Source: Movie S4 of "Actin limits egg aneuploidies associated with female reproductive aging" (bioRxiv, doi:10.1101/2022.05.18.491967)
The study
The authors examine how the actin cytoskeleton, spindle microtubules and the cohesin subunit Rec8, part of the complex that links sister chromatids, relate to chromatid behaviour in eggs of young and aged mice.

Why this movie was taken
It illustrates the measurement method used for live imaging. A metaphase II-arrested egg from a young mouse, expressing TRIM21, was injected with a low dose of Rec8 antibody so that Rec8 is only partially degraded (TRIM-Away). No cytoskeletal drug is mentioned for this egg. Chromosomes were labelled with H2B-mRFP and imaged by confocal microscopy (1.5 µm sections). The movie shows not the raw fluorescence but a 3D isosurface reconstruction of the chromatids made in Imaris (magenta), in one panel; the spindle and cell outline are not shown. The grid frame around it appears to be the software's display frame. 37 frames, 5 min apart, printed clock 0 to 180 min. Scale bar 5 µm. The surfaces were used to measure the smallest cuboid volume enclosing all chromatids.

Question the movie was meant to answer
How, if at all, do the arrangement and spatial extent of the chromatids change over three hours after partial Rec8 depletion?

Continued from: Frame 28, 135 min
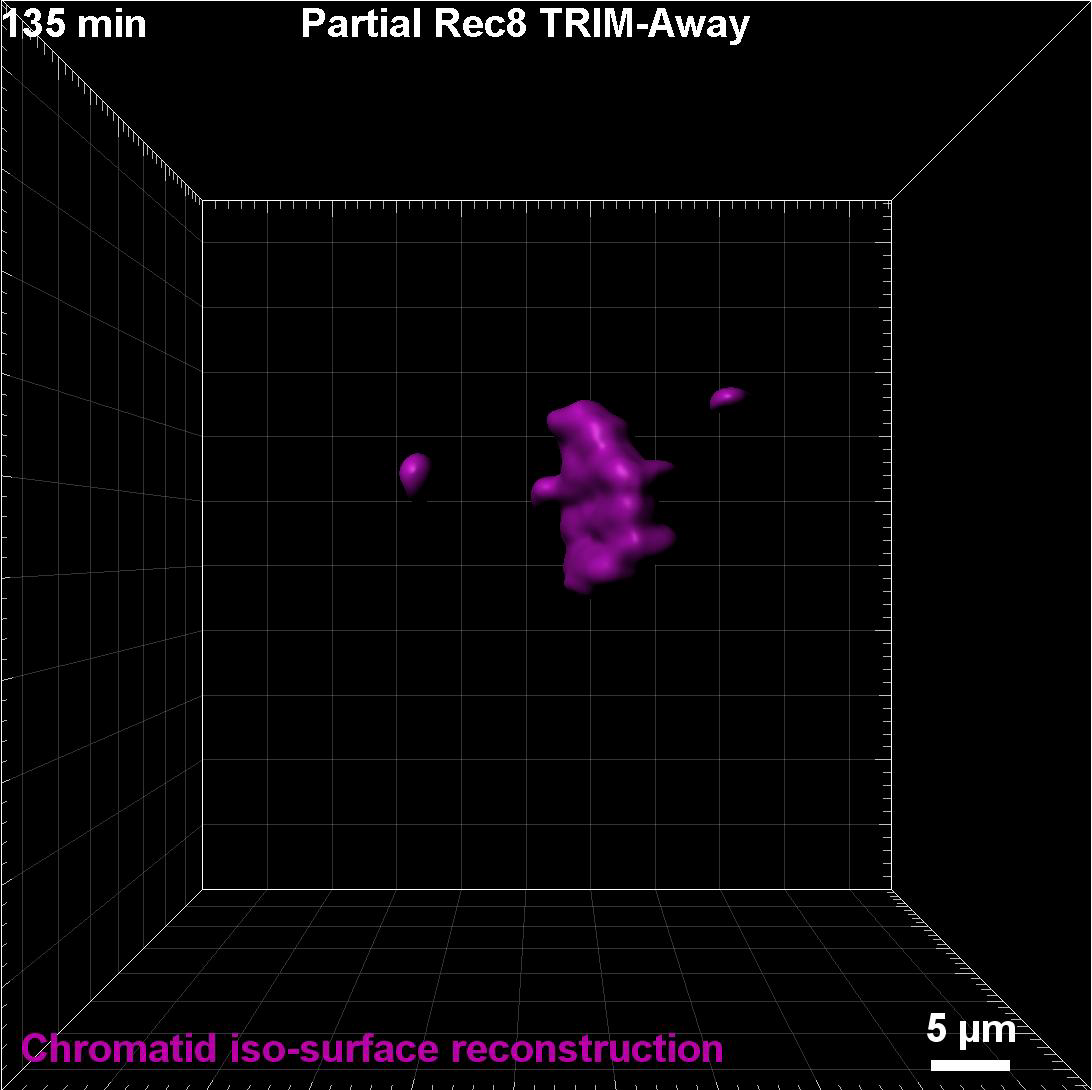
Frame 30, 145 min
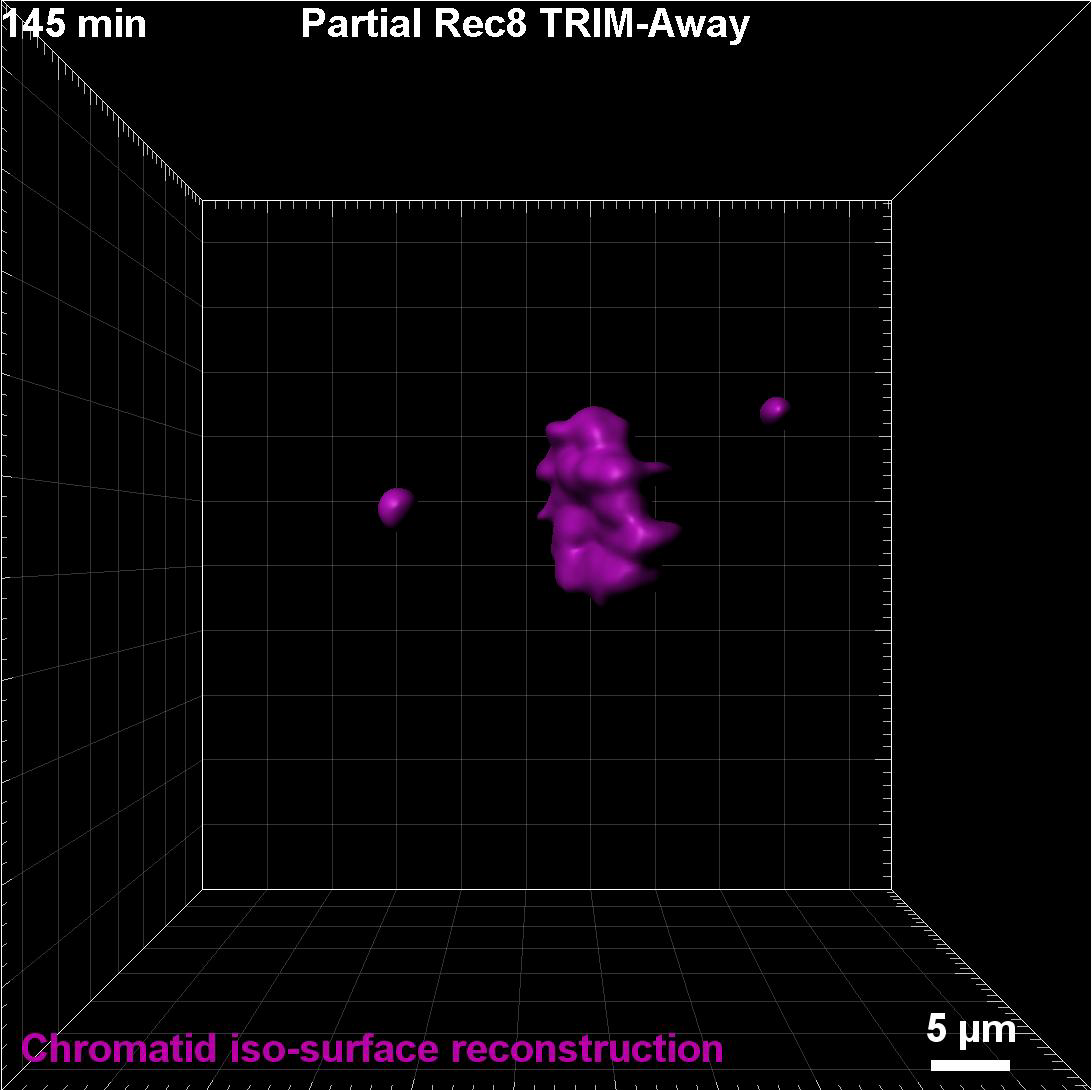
The two detached bodies, probably single chromatids, are still being carried apart, but more slowly and unevenly: their outer ends go from about 22.5 to 24 µm by 140 min, then to 27 µm by 145 min. Most of that late gain comes from one body, which jumps roughly 2.5 µm outward while the other almost stops moving outward and slips about 1 µm sideways. Each chromatid thus seems to be driven by its own microtubules. In other work, mouse metaphase II spindles measured 30.5 ± 4.9 µm [PMC4728387], so the slower body, about 13 µm from the plate's centre, may be nearing a pole, though the poles are unseen.

Most chromatids stay in one mass, still about 12 by 9 µm, which again argues for enough residual Rec8 to resist the pull. Its surface becomes more ridged, with short points on both flanks and a new ledge below the lower projection. Their alignment with the escape direction suggests tension on weakened pairs, but they remain attached and could be ordinary arms.

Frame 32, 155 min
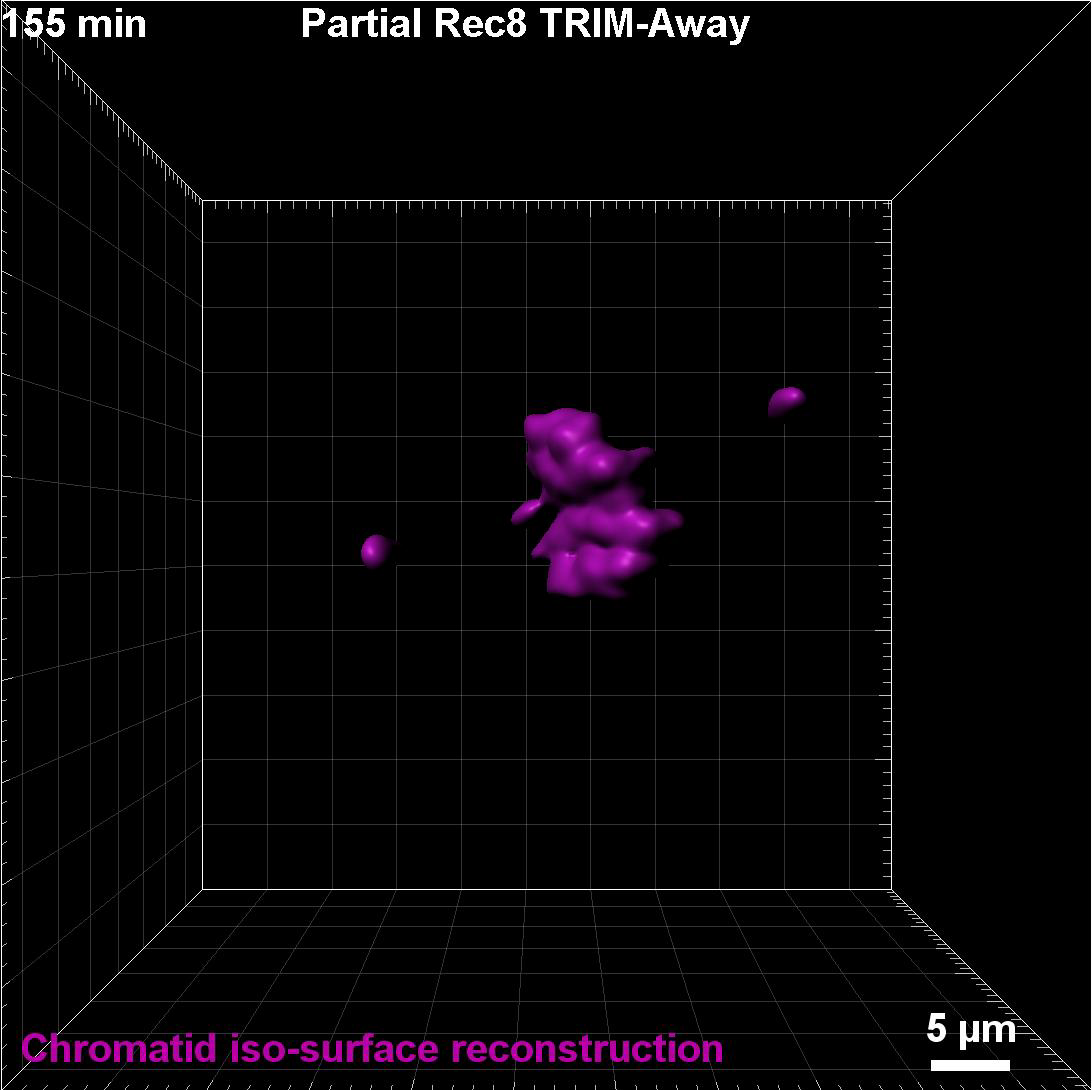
The spindle now seems to be turning as a unit, with both detached chromatids probably still attached to it. The line joining them tilts by roughly 6°, one moving about 3 µm down while the other edges up, and the plate leans the same way as its cap shifts about 2 µm sideways. Because plate and escapees turn together, this supports the spindle axis running across the plate and suggests that the slower body's earlier sideways slip was partly rotation.

The escapees' separation grows from about 27 to 30 µm, gaining less in the second half. That is near the typical spindle length cited earlier, so they are probably close to the poles, though these remain unseen.

Residual Rec8 probably still holds most sisters, but the plate loosens further: its width rises from about 9 to 11 µm while its length stays near 12 µm. By 155 min, an elongated body hangs from its waist by a thin neck beside a new cleft. This could be another chromatid starting to leave, but it remains attached, and rotation may expose the gap.

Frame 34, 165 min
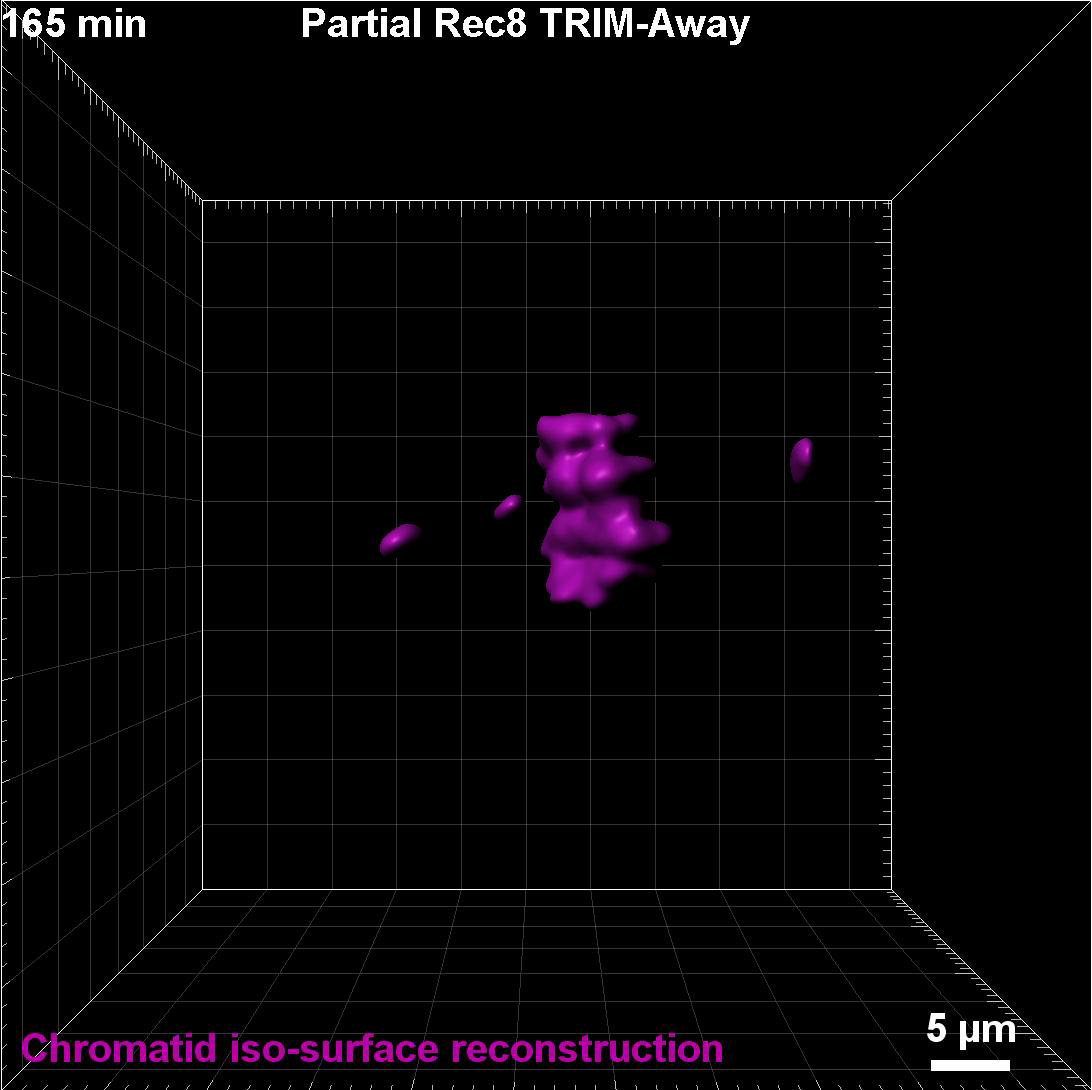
Residual Rec8 has probably failed at another site: the body hanging from the plate's waist detaches by 160 min and stands about 1.5 µm clear at 165 min, with a gap also visible in the fluorescence of this egg (Movie S3). This weakens the idea that rotation merely exposed the gap. Its outer end advances only about 1 µm, but it heads toward the same side as one earlier escapee, as expected of a chromatid pulled toward that pole. No matching sister has emerged opposite, though it could still be within the plate.

The first two escapees stop separating: their outer ends go from about 30 to 28 µm apart. One backs inward by about 1.5 µm while the other edges slightly further from the plate, so the change is not simply symmetric foreshortening by tilt. That fits one chromatid slipping back on its microtubules near a pole, though depth is hidden. Their connecting line swings back by about 9° as the plate straightens, so the spindle is probably rocking rather than turning one way.

Most chromatids remain massed, now about 9 by 12 µm, with finger-like projections aligned along the escape direction, suggesting continued tension.

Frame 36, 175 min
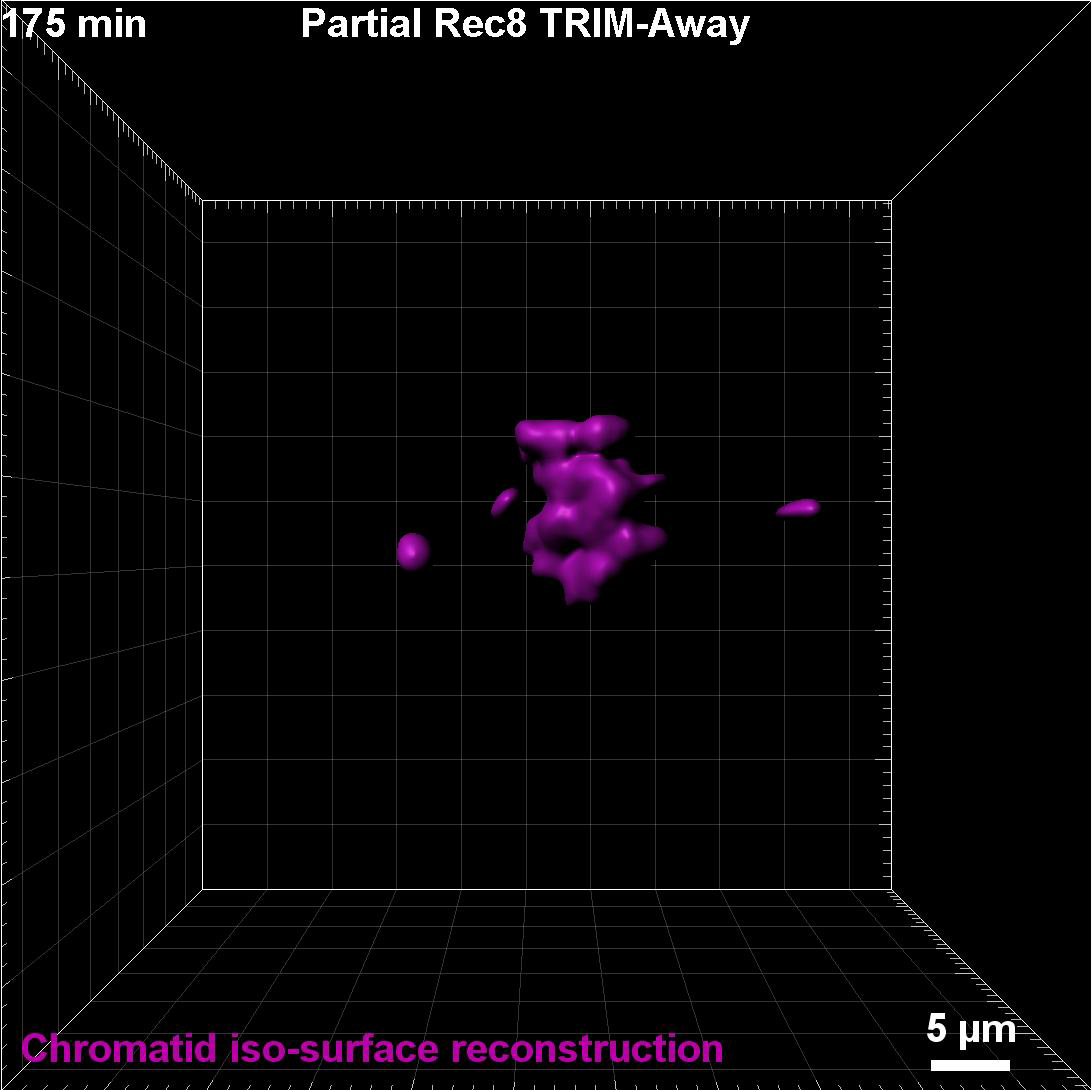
One of the two first escapees is now drifting back toward the plate while the other holds its distance, so the poleward run has ended and partly reversed on one side. The returning chromatid comes about 1.5 µm closer to the plate's centre, most of it by 170 min, adding to its retreat before 165 min; the other stays about 13.5 µm away. Their outer ends go from about 28 to 27 µm apart. One bends, then appears round at 175 min, probably seen end-on; the other drops about 3 µm and swings from steep to nearly parallel with the escape axis. This fits chromatids swivelling on microtubules, or being loosely held. In another partially depleted egg of this study (Movie S6), two escapees rejoined the plate, so a return by changed microtubule attachment is plausible, but none rejoins here.

The line joining them tilts about 4–5° one way while the plate's cap shifts about 1.5 µm the other way, so rigid rocking of the spindle, my suggestion at 165 min, does not explain this interval.

The third body barely moves, and the plate closes some of its gap, so sustained poleward pulling of it is not yet shown. Residual Rec8 probably still holds most sisters, but the plate is looser: it widens to about 9.5 µm, a cleft undercuts the cap and a pit opens lower down. No further body detaches.

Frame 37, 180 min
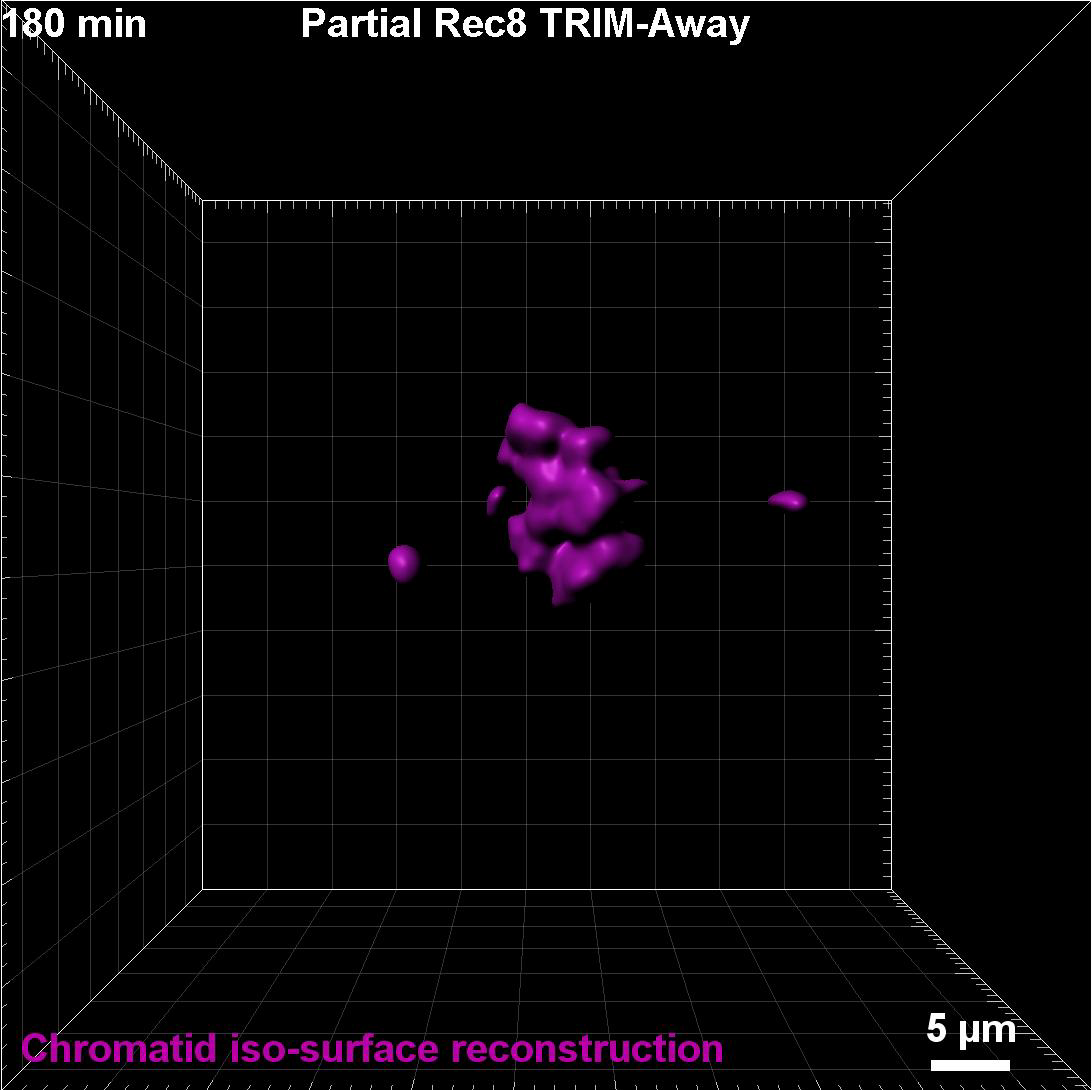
The three-hour record ends with most chromatids still in one connected plate and three bodies outside it, so residual Rec8 probably still holds most sisters while cohesion has failed locally. The two farthest escapees keep their separation, with outer ends about 27 µm apart, but not symmetrically: one lies about 14 µm from the plate's centre, as expected near a pole, the other only about 10 µm after its earlier retreat. Plate and all three bodies drift roughly 0.5–1.3 µm the same way while the egg outline in the fluorescence movie (Movie S3) stays put, so the spindle is probably carrying them. The plate outpaces the third body and narrows its gap to under 1 µm, so that body makes no clear poleward progress of its own.

Within the plate, the cap largely rejoins the middle, so its undercut was not lasting. The lower pit instead opens into a cleft reaching one flank, leaving the lower lobe attached mainly at the opposite side; loosening or rotation could explain this.

The plate's length has barely changed from 12 to 13 µm, but escapees have roughly doubled the chromatids' overall span. An enclosing cuboid would thus mainly register these few, rather than wholesale separation.

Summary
In a metaphase II egg, Rec8-cohesin holds sister chromatids together while kinetochore microtubules pull them toward opposite poles. TRIM21 with a low antibody dose should degrade some Rec8 without separase, leaving the remaining links to carry that load.

For about 90 min the chromatids stay in one plate about 12–13 µm long, which probably turns edge-on and shuttles by 1–2 µm within the egg. Its lobes and clefts shift, but many of these changes could be rotation, and the small bodies beside it are probably ends of attached chromosomes. By 100 min two arms project from opposite flanks near one end. One is a separate body by 110 min and the other by 115 min. They hover about 13–14 µm apart, measured between outer ends, until 125 min, then separate to about 22.5 µm by 135 min and 30 µm by 155 min, probably drawn toward opposite poles. One then backs about 3 µm toward the plate. A third body detaches by 160 min but makes little clear progress. At 180 min the outer pair, about 27 µm apart, flanks a looser, cleft plate that is still connected. Residual Rec8 therefore probably holds most sisters, while cohesion fails locally.

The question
For this egg, the movie shows clearly that the chromatids' extent increases late and unevenly. The group is compact at 0 and 35 min, projects arms at 100 min, has two distant bodies at 145 min, and has a third body and a deeply cleft plate at 180 min. The span across the plate rises from about 10 to 27 µm, while plate length barely changes. An enclosing cuboid should thus grow mainly through a few escapees, although depth and cuboid volume are not displayed. The fluorescence movie of the same egg (Movie S3) shows the same three separations; by its scale bar distances are about 14% smaller, so absolute sizes are approximate.

The cause is answered only partly. In a fully depleted egg of this study (Movie S9) chromatids are scattered by 60 min, so the intact plate here fits partial loss. But this is one egg, with no undepleted control, Rec8 measurement or visible spindle or actin, and the merged surfaces cannot prove that sisters separated.

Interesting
First, the two escapees leave neighbouring sites within about 5 min, in opposite directions, and are of similar size. They could be sisters from one pair whose cohesin failed. I am moderately confident that they are chromatids, less so that they are sisters. Tracking labelled centromeres, or chromosome-specific FISH after fixation, would test this.

Second, they hover until 125 min, then each moves from the plate at about 0.5 µm/min before stalling, and one partly returns. A remaining thin link, changing kinetochore attachments or spindle actin could restrain them first; elsewhere, disrupting actin hastened scattering of separated chromatids [PMC12618256]. Arrival near the poles could end the run, and new attachments could cause the return; in another partially depleted egg (Movie S6) two escapees rejoined the plate. The pause, run and return are fairly secure in projection, the causes speculative. Imaging kinetochores, microtubules and actin together, with and without actin disruption, would separate these.

Third, the third body leaves without a visible partner and barely advances. It looks no larger than the first two, which favours a single chromatid whose sister remains in the plate, but an intact chromosome with unbalanced attachment is not excluded. My confidence is low, because projection and thresholding distort size. Kinetochore counts and per-chromosome Rec8 staining would help.

